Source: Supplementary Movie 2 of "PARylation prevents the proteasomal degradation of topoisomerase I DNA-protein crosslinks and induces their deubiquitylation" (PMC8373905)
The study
The authors track single molecules of human topoisomerase I (TOP1), an enzyme that cuts and rejoins DNA to relieve supercoiling, in live cells. They compare cells given solvent (DMSO), camptothecin (a drug that traps TOP1 on DNA), a proteasome inhibitor, an inhibitor of the PAR-removing enzyme PARG, or combinations, to study how trapped TOP1 is repaired.

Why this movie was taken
It is the before-treatment recording, the reference for the treated groups. Human osteosarcoma U2OS cells were transfected with TOP1 fused to HaloTag and labelled with Janelia Fluor 549 ligand, which binds the tag covalently. The single channel, shown in orange, reports TOP1-HaloTag; bright spots are the signals localised and tracked as single molecules. There is one panel, with no drug added. Imaging used a 100x objective with inclined laser illumination and an sCMOS camera. The file has 500 frames of 162 by 170 pixels; frame interval and scale are not given, and no clock or scale bar is printed.

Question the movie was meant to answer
How many TOP1 molecules are visible in an untreated cell, where are they, and how, if at all, do they move from frame to frame?

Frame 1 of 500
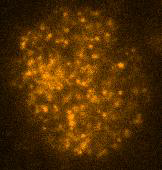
TOP1 is filling the nucleus of an untreated U2OS cell, where it relieves the supercoils that transcription and replication generate. It nicks one DNA strand, holding the end through a covalent tyrosine bond, lets the helix swivel, then reseals the nick and releases. From other work, this covalent state is normally brief, and the enzyme alternates between diffusing through the nucleoplasm and binding chromatin; camptothecin prolongs the cut state, and the trapped protein must then be removed, partly by the proteasome. This drug-free cell provides the baseline mobility against which such trapping and repair can be judged.

TOP1-HaloTag marks out a roughly oval nucleus against dark surroundings, with about a hundred distinguishable spots; crowding makes an exact count unsafe. A molecule must stay nearly still during the exposure to form a compact spot, so the sharp ones are probably bound or slow, while fast or out-of-focus molecules would contribute to the haze. TOP1 is unevenly distributed: one broad, merged patch on one side of the nucleus may be a nucleolus, where TOP1 is known to concentrate (PMC8661406), though no nucleolar marker confirms it. Elongated clusters probably combine neighbouring molecules. One frame cannot separate bound from mobile TOP1; that depends on how long spots persist and how far they move.

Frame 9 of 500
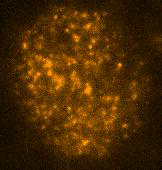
TOP1 is behaving as at least two populations: most molecules change position or drop out of view within a few frames, while a substantial minority stay put. Somewhat under half of the spots in this early part of the recording have a counterpart in the same place one frame later, but only about a quarter do after five, against about a twentieth expected by chance. A spot on the sparser side of the nucleus and another at the opposite edge stay almost in place throughout, and a third settles near the upper edge by about frame 5 and holds there, as expected of enzyme held on slowly moving chromatin, although successive molecules binding the same site would look alike. Elsewhere the pattern is largely redrawn, probably by TOP1 releasing, diffusing and rebinding, with some dye bleaching or focus loss. At this crowding, the moving spots cannot be paired reliably across the whole interval.

The dense patch stays enriched, but its interior rearranges from frame to frame, and it has now thinned into separate clusters. If it is a nucleolus, TOP1 is probably exchanging within it rather than forming a fixed deposit; its shifting outline makes that identification less secure. The nucleus itself holds its position, so whole-cell drift does not explain the changes.

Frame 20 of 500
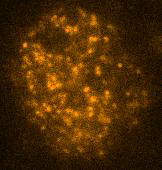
TOP1 keeps redistributing on a nuclear layout that hardly changes, as expected if molecules exchange quickly while the places that retain them last longer. The molecule on the sparse side stays in place throughout and ends somewhat dimmer, and the one near the upper edge is equally steady; both are consistent with TOP1 held on chromatin. The spot at the opposite edge is less secure: it fades midway and is bright again by frame 20, so focus change, dye blinking or a second molecule binding there could all explain it, and the earlier reading of one stably held enzyme is weakened.

Within the dense region, a cluster near the nuclear centre keeps roughly its position while its outline changes repeatedly, probably because TOP1 enters and leaves a favoured binding area. Conversely, a pocket near the upper edge of the nucleus stays TOP1-poor as molecules around it are redrawn. It may be a compartment offering few binding sites, though without a DNA or nucleolar marker its identity is open. Total nuclear signal has already slipped by roughly 6% since the start, probably through bleaching; that is too little to account for a pattern that is mostly redrawn within a few frames.

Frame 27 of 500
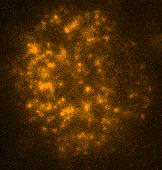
TOP1 is ending one of its clearest stays while others continue. The sharp molecule on the sparse side of the nucleus is bright to frame 21, then drops to nothing in a single frame and has not returned by frame 27. A one-step loss at steady brightness is what one labelled molecule should give, and its neighbours do not shift with it, so it either left chromatin or its dye bleached, which look alike. The spot at the opposite edge also fades, and a broader cluster now lies just inside its position. The spot near the upper nuclear edge, however, stays sharp and in place throughout.

Another spot near the nuclear centre also holds its place, varying only in brightness, so these two are now the best candidates for chromatin-bound TOP1. The large cluster beside the central one spreads, splits and rejoins slightly nearer the nuclear edge, as expected if different molecules occupy neighbouring sites rather than one fixed aggregate. The upper TOP1-poor pocket persists, which supports a lasting nuclear compartment. Without a timescale, these stays cannot be converted into residence times.

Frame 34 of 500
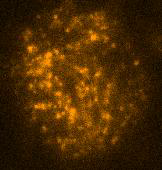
TOP1 continues to exchange rapidly over a few favoured sites, and this interval shows short and long stays side by side. Near the nuclear centre, the candidate for chromatin-bound TOP1 keeps its place, though it fades, recovers and is hard to pick out of a diffuse patch by frame 34. A second spot lights up beside it by frame 31, peaks at frame 32 and is gone by frame 34, probably a brief binding visit, although passage through focus or dye blinking would look the same.

The neighbouring large cluster tightens into a compact core that holds its position from about frame 29, only elongating at the end. It is steadier than my last note implied, though different molecules could be occupying it in turn. In the dense region, one bright cluster disperses while TOP1 gathers just above it. A sharp spot also appears on the sparse side at frame 34; with no drug present, new molecules keep coming into view as others are lost.

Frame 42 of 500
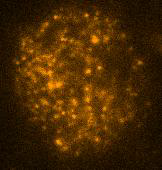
TOP1 is exchanging at its clustered sites while a few positions outlast that turnover. In the dense region, the bright cluster persists through frame 37, then fades. From frame 38 a compact spot forms below it, on the side toward the nuclear centre, and by frame 41 a second lies alongside, until they almost merge. The site of enrichment has shifted without a visible track between the two, so separate binding and release is more likely than one aggregate migrating. The tightened cluster beside the nuclear centre also breaks into small spots by frame 42, as expected of several molecules rather than a fixed deposit.

The candidate for chromatin-bound TOP1 reappears from its diffuse patch and keeps its place, as does a bright spot in the upper nucleus. On the sparse side, a partner joins the recently appeared spot at frame 39 and fades by frame 42, probably a brief visit, although blinking or focus change could also explain it.

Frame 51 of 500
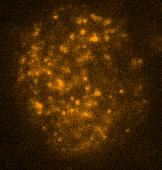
TOP1 is returning to favoured sites after leaving them, which supports exchange at lasting sites over one fixed deposit. In the dense region, the near-merged pair survives frame 43 and then comes apart: one half drops sharply at frame 44 and its place stays weak, while the other dims into surrounding haze but keeps some signal where it was. By frames 50 and 51 a compact cluster has re-formed close to the lost half, probably fresh molecules binding the same neighbourhood, although focus changes could contribute.

Shorter visits overlap with this. Near the nuclear centre, TOP1 gathers from frame 47, is brightest at frames 48 and 49, and has dwindled to a faint spot by frame 51. A steadier spot just below it keeps its place throughout. The bright spot in the upper nucleus also holds position, dimming at frame 45 and then recovering, so more than one molecule may share that site. The sparse-side spot is sharp to frame 49, then dims beside a blurred neighbour, but signal remains at its place at frame 51, so dimming is not yet loss.

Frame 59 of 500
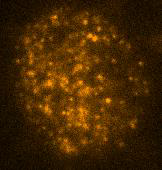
TOP1 is adding new stays to favoured sites that outlast the molecules using them. In the upper nucleus, the bright spot held through earlier intervals stretches from about frame 54 and by frame 59 resolves into two touching spots, strengthening the suggestion that more than one molecule shares that site. Where the dense region meets the sparse side, a sharp spot is present by frame 54 and barely moves thereafter, ending brightest at frame 59. It is now a good candidate for chromatin-bound TOP1, though brightening could reflect better focus or a second arrival.

The large dense-region cluster splits at frame 52, is mostly lost by frame 54 and gathers again nearby from frame 56, repeating the earlier loss and return. TOP1 also builds into a broad, shifting patch below the nuclear centre, probably several molecules exchanging. The cluster nearer the lower nuclear edge stays put through frame 56, then elongates toward the centre; whether it moved or neighbouring molecules replaced it cannot be told.

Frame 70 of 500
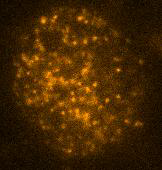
TOP1 is binding around TOP1-poor compartments while its longer stays continue elsewhere. The upper pocket becomes clearest at frames 65 and 66, when spots line both its outer edge and its inward side; the steady spot near the upper nuclear edge, in place since about frame 5, is one of this outer row. By frame 70 some spots lie within the former gap, leaving a smaller void. A second rounded void in the dense region is bordered by clusters from frame 65, persists through frame 68, then narrows. Because TOP1 is usually enriched in nucleoli (PMC8661406), these poor spaces are more probably other chromatin-poor bodies edged by bindable chromatin, although a small focus change could have sharpened both. The void in its midst further weakens my reading of the dense patch as one nucleolus.

The chromatin-bound candidate bordering the sparse side barely moves, though it dims. A partner beside it is visible from about frame 63 to 66 and gone by 68, probably a brief visit. Longer stays also appear at the upper nuclear edge from frame 63 and on the sparse side from frame 65, both lasting to frame 70. The lower-edge cluster mostly disperses.

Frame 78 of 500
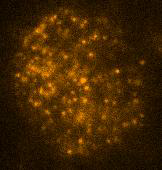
TOP1 keeps turning over in the dense region while some molecules elsewhere hold their places, so bound and exchanging behaviour still coexist without drug. The linked chain of clusters at frame 70 breaks up by frame 71. TOP1 then gathers into a broad, changing patch near its former place, most compact around frame 75, probably through successive binding and release rather than travel of one assembly. The ring-like outline below it is clear only at frame 78, too brief to call a compartment.

By contrast, the sharp sparse-side spot and one at the lower tip barely move throughout, making them good candidates for chromatin-bound TOP1. One at the nuclear edge beside the sparse side almost vanishes around frame 72 and is back in the same place from 74, so blinking or a second occupant is possible. The earlier candidate bordering the sparse side also stays, but ends dimmer. Two new stays begin by frame 74 inward of the upper pocket and last to frame 78. That pocket remains TOP1-poor as its outer rim is relined, supporting a lasting compartment; the rim spot that arrived near frame 63 is no longer distinguishable, but the older one beside it stays.

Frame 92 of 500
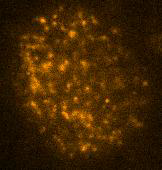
TOP1 is ending several of its longer stays, while a few sites keep or regain signal. The sharp sparse-side spot I proposed as chromatin-bound is not distinguishable at frame 83; a spot near its place at frame 85 could be a return or a blinking dye. The one at the adjacent nuclear edge holds through frame 87 and is gone by 90; release and bleaching would look alike. By contrast, the candidate bordering the sparse side stays put from 78 to 92 despite passing neighbours, and the spot on the outer rim of the upper pocket also holds, having kept its place since about frame 5; that makes it the most durable sharp candidate so far. Just below the nuclear centre, signal recurs at one position after becoming hard to resolve, so successive occupants are possible.

Below that, TOP1 forms a curved, changing band from frame 87 to 92 where earlier signal was diffuse, probably several molecules exchanging along neighbouring sites. The dense-region void is clear at frames 83 and 85, then blurs, so its reappearance favours a recurrently TOP1-poor space, though focus may contribute.

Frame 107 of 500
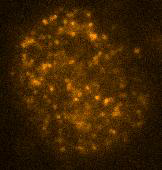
TOP1 is showing its clearest split so far between held and exchanging molecules. Three sharp spots, two near the nuclear centre and the candidate bordering the sparse side, hold their positions and mutual spacing from frame 92 to 107, and the long-held rim spot of the upper pocket stays too. That is what chromatin-bound enzyme should do, though successive occupants could be involved; the border candidate ends broader, probably with a neighbour beside it.

Around them, TOP1 is redrawn quickly. The bright clusters of the upper dense region spread into haze by frame 97, and the curved band below the centre breaks up, re-forms at frame 102 and is diffuse by 107, again favouring repeated binding in one neighbourhood. In the upper nucleus, a TOP1-poor space is distinct by frames 102 to 105, with spots along its border, then partly fills. One border spot appears by frame 102 and stays to 107. This space is probably another poorly bound compartment; a nucleolus would be expected to hold more TOP1, and focus could alter its contrast.

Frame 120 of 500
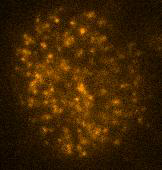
TOP1 is ending some stays while others run on, so the trio I described as held together separates. One spot near the nuclear centre keeps its place from frame 107 to 120, although crowding obscures it around frame 116. A sharp spot in the dense region also stays put throughout, making both good candidates for chromatin-bound enzyme. The other central spot is joined by a bright cluster at frames 111 and 112, and signal at its place then drops away at 113. The rim spot of the upper pocket, held for about a hundred frames, is lost just as abruptly at frame 108, though signal returns near its place by about 113. The candidate bordering the sparse side is lost at frame 109, then signal returns near its place at 113 and 118, so repeated occupancy or blinking now seems likelier than one continuously visible molecule.

Beside the central spot, TOP1 forms a linear cluster from frame 116, most stretched at 118 and more compact by 120. Its changing shape over several samples suggests neighbouring molecules, perhaps along a chromatin border, more than blur from one moving enzyme. The upper TOP1-poor space is sharply ringed at frame 113, then spots appear within it by 120, so its boundary is permeable or focus has shifted.

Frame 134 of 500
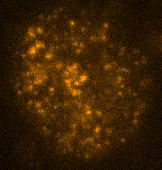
TOP1 is gathering afresh around the nuclear centre while two stays outlast the rearrangement. The linear central cluster is compact at frame 122, then loosens into a diffuse, curved band by frame 127. Separate clusters appear slightly toward the upper nucleus at frame 129 and grow into a hooked group around a small gap by frame 134. This building from several spots favours repeated binding at neighbouring sites over travel of one assembly, though focus could sharpen some of it, and the gap is too recent to call a compartment.

The sharp dense-region spot keeps its place at every sampled moment, as does one near the upper nuclear edge, so both are strong candidates for chromatin-bound TOP1, or for sites quickly reoccupied. The central candidate is visible at frame 122 but no longer distinguishable by 125; release, bleaching and crowding remain possible. Along the upper edge of the dense region, small spots at frame 129 give way to paired, brighter clusters by 134, probably as more molecules bind nearby.

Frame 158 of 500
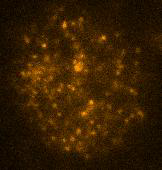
TOP1 is ending one of its longest stays and rebuilding the central clusters several times over, so even the favoured sites change shape as molecules exchange. The sharp dense-region spot I called a strong chromatin-bound candidate is broader by frame 138 and no longer distinguishable at 142; release, bleaching, focus loss or crowding could each explain that. The one near the upper nuclear edge keeps its place through frame 150, then weakens as a brighter neighbour appears beside it.

Near the nuclear centre, the hooked group breaks up by frame 138. TOP1 is next seen there in a compact cluster, then a broad one, then an open arch around frame 150, and finally a compact cluster with a tail toward the upper nucleus. The arch encloses a gap different from the earlier one, which argues against a lasting compartment and for binding at changing neighbouring sites. By contrast, the upper TOP1-poor pocket is again clearly bordered at frames 138 and 142. A new sharp spot at the upper dense region holds from 154 to 158.

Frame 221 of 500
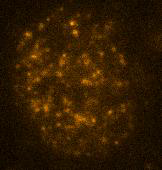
TOP1 is dismantling its brightest central assembly while two neighbouring positions in the upper nucleus outlast the rearrangement. Near the nuclear centre, the compact cluster becomes a side-by-side pair at frame 169 and is largely gone by 179. The sharp upper dense-region spot still has signal in place at 169 but is lost at about frame 176; release and bleaching remain possible.

At frame 179, TOP1 spots trace a long arc along the upper nuclear edge beside the dense region, probably enzyme bound to peripheral chromatin, and by 189 curved bands appear low in the nucleus instead. A broad TOP1-poor space is bordered by clusters at 211 and remains at 221; TOP1 usually favours nucleoli, so this is more probably another poorly bound region. In the upper nucleus, one spot keeps its place with almost no break and a second recurs within a small area below it, sharpest from about 200 to 221, consistent with one long stay beside a reused site. Another spot settles at the dense-side nuclear edge from about frame 205 and holds. The sparse-side border ends farther inward, so focus change or nuclear deformation may contribute to the redrawing.

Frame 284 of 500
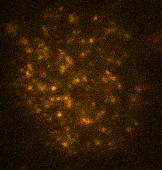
TOP1 is filling in its most conspicuous poor space while returning to neighbouring favoured sites, so apparent compartments are changing faster than the retention landscape around them. The broad space in the dense region is still clear at frame 231, but contains spots at 242 and haze at 253; it partly clears at 263 and is crossed by clusters again by 273. This favours a region with intermittent binding over a fixed compartment, though focus change could contribute.

Below the nuclear centre, by contrast, TOP1 signal recurs near one position in every sample: a band at first, compact at 242 and 253, then looser, and compact again at 284. Different molecules probably reuse that neighbourhood. The spot at the dense-side nuclear edge holds its place from 221 to 284, a strong candidate for chromatin-bound TOP1 or a quickly reoccupied site. The upper pair lasts to about 242 and is not recognisable by 263, while a bright spot at the sparse-side edge is there for only about seven frames around 240, probably a brief stay. Spots again lie farther out on the sparse side, so the inward border at 221 was probably uneven occupancy or focus, not lasting nuclear deformation.

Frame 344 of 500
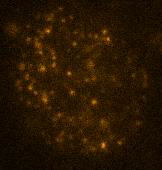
The labelled TOP1 pool is thinning again while exchange continues: nuclear signal, which levelled off after about frame 180, has fallen by about a quarter since 284. In the dense region, TOP1 gathers into a rounded cluster at frame 294, disperses by 304, forms a chain of clusters toward the upper nucleus at 314, loses that too by 324, and appears as several separate spots near the nuclear centre at 334. By 344 mostly isolated spots remain over weaker haze, probably because dye bleaching leaves fewer fluorescent molecules; this need not mean less TOP1.

Longer-lasting positions stand out. The spot at the dense-side nuclear edge never leaves its place in this interval, and one near the lower nuclear edge holds from about 301 to 344, ending brightest, so bound TOP1 or repeated occupancy is likely. A faint spot at the upper nuclear margin appears in every sample, but could be immobile label outside chromatin. The favoured site below the centre becomes spots and bands, then only haze by 344.

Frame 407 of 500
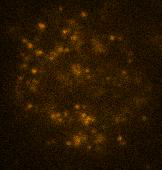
TOP1 can still gather into clusters with a thinner labelled pool, so the mostly isolated spots at frame 344 were partly a momentary arrangement and not just progressive bleaching, as I had implied. In the dense region, TOP1 forms a bright column by frame 355, disperses by 365, lines up as a chain of spots at 386, and is seen in clusters nearer the nuclear centre at 397, which loosen by 407. The changing shapes favour repeated binding at neighbouring sites, although focus could contribute.

The favoured neighbourhood below the centre, only haze at 344, regains TOP1: sharp spots at 386 give way to an elongated cluster at 397 that remains at 407. The spot at the dense-side nuclear edge, in place for about two hundred frames, vanishes in one step at frame 407, as release or bleaching of a single labelled molecule would look. The bright lower-edge spot I highlighted is lost just after frame 350, but a dimmer neighbour has signal near one place throughout, shifting slightly inward at 407. It may be chromatin-bound TOP1 or a reused site.

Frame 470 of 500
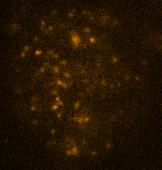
TOP1 is still reusing favoured sites as its labelled pool thins further. At the lower tip of the nucleus, signal stays near one position without a clear break from about frame 414, as a band at 428, a compact spot brightest around 459 and a small cluster by 470. Its changing brightness and shape suggest that more than one molecule contributes, though one held molecule with changing neighbours could look similar. The neighbourhood below the centre loses its cluster by 449 and regains an elongated one at 470, repeating its earlier loss and return.

In the upper nucleus, TOP1 is spread along a band at frame 449, a narrower column at 459 and a compact oval at 470, with a separate spot recurring beside it. Several molecules probably exchange there, although focus could alter the shape. Clusters also recur along the inner dense region from 449, as different spots and arcs. The sparse side keeps only scattered, mostly faint spots, probably through bleaching on top of naturally low occupancy.

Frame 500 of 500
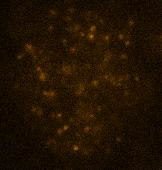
TOP1 ends the untreated recording with the same mixture of lasting sites and rapid exchange, from a visible pool giving only about a quarter of the starting nuclear signal. At the lower tip, signal never leaves its place and narrows to one sharp spot from frame 490 to 500, so a single bound molecule may now hold this site. In the upper nucleus, the compact oval shrinks by 475 and is gone soon after 480, while the spot beside it recurs within a small area to the end; the two therefore turn over independently.

On the outer dense side, TOP1 gathers by 480 and keeps one position as its outline narrows, probably as its occupants change or bleach. Near the centre, by contrast, a sharp pair at 495 is lost by 500, probably a brief visit. The cluster below the centre has dissolved again. Roughly thirty clear spots remain, about a third of the starting number, with others too faint to count safely, so both bound-like and exchanging TOP1 persist without drug, although with no frame interval the stays cannot be turned into residence times.

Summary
TOP1 relieves DNA supercoiling by briefly cutting one strand, letting the helix swivel and resealing it. In this untreated nucleus it behaves as a mixture: most of the pattern is redrawn within a few frames, while a minority of spots hold their places, probably on chromatin. At frame 1, TOP1 is concentrated in a dense region on one side. A spot near the upper nuclear edge stays from about frame 5 to 107 and one at the dense-side edge from 205 to 406; several sharp spots, including a sparse-side one at frame 22, vanish in a single step, as one labelled molecule leaving or bleaching would. Three sharp spots keep their spacing from 92 to 107 before separating in fate by 120. Clusters form, disperse and return nearby, for example around frames 43–51 and below the nuclear centre at 87–107, 242–284 and 386–397, which favours exchange at reused neighbourhoods over fixed aggregates. TOP1-poor spaces also open and fill, notably from 211 to 273. Nuclear signal falls from the first frames, levels off at roughly 180–290 and ends at about a quarter of its start, probably through bleaching. No frame interval is given, so these stays cannot be converted into seconds.

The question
The movie answers it partly. About a hundred TOP1 spots can be distinguished at frame 1 and roughly thirty clear ones at 500, with others too faint or crowded to count safely. These are visible labelled spots, not total enzyme, and some merge several molecules. They lie throughout the nucleus, with enrichment on one side for most of the recording and sparse occupancy opposite. Movement is mixed: somewhat under half of the spots have a counterpart in the same place one frame later, about a quarter after five frames and about a seventh after forty, against some 5% by chance. In the paper's camptothecin recording, of another cell, about half still match after five frames and some 40% after forty, so trapping would show as a larger held fraction. Most spots that persist do so in place; rapid travel of individual molecules could not be followed. Release, bleaching, blinking and focus loss look alike, so bound fractions and diffusion rates need proper tracking with a known frame time.

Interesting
First, TOP1 repeatedly returns just below the nuclear centre, the most consistently enriched neighbourhood in the nucleus, particularly from about 200 to 340. This could be a highly transcribed or supercoiled region, or simply dense chromatin. I am confident of the recurrence, but not of its cause. Co-imaging DNA, nucleoli and RNA polymerase, then inhibiting transcription, would test it.

Second, TOP1-poor spaces acquire bordering spots and later fill (frames 65–70, 113–120, 211–273). TOP1 usually concentrates in nucleoli (PMC8661406), so they are more probably other compartments of varying occupancy, or the result of chance gaps or focus changes; confidence is low to moderate. Volumetric imaging with nucleolar and speckle markers, compared against randomised positions, would tell.

Third, the one-sided enrichment stays nearly constant until about frame 400, even as signal falls, then fluctuates and is almost level at frame 500. Steady bleaching alone would not give that timing, so small numbers of remaining molecules or a focus change are likelier than gradual depletion of a long-bound pool. I am moderately sure of this pattern but not of its cause. Early and late time-averaged maps, a Halo-tagged histone control and reversed illumination would separate these.

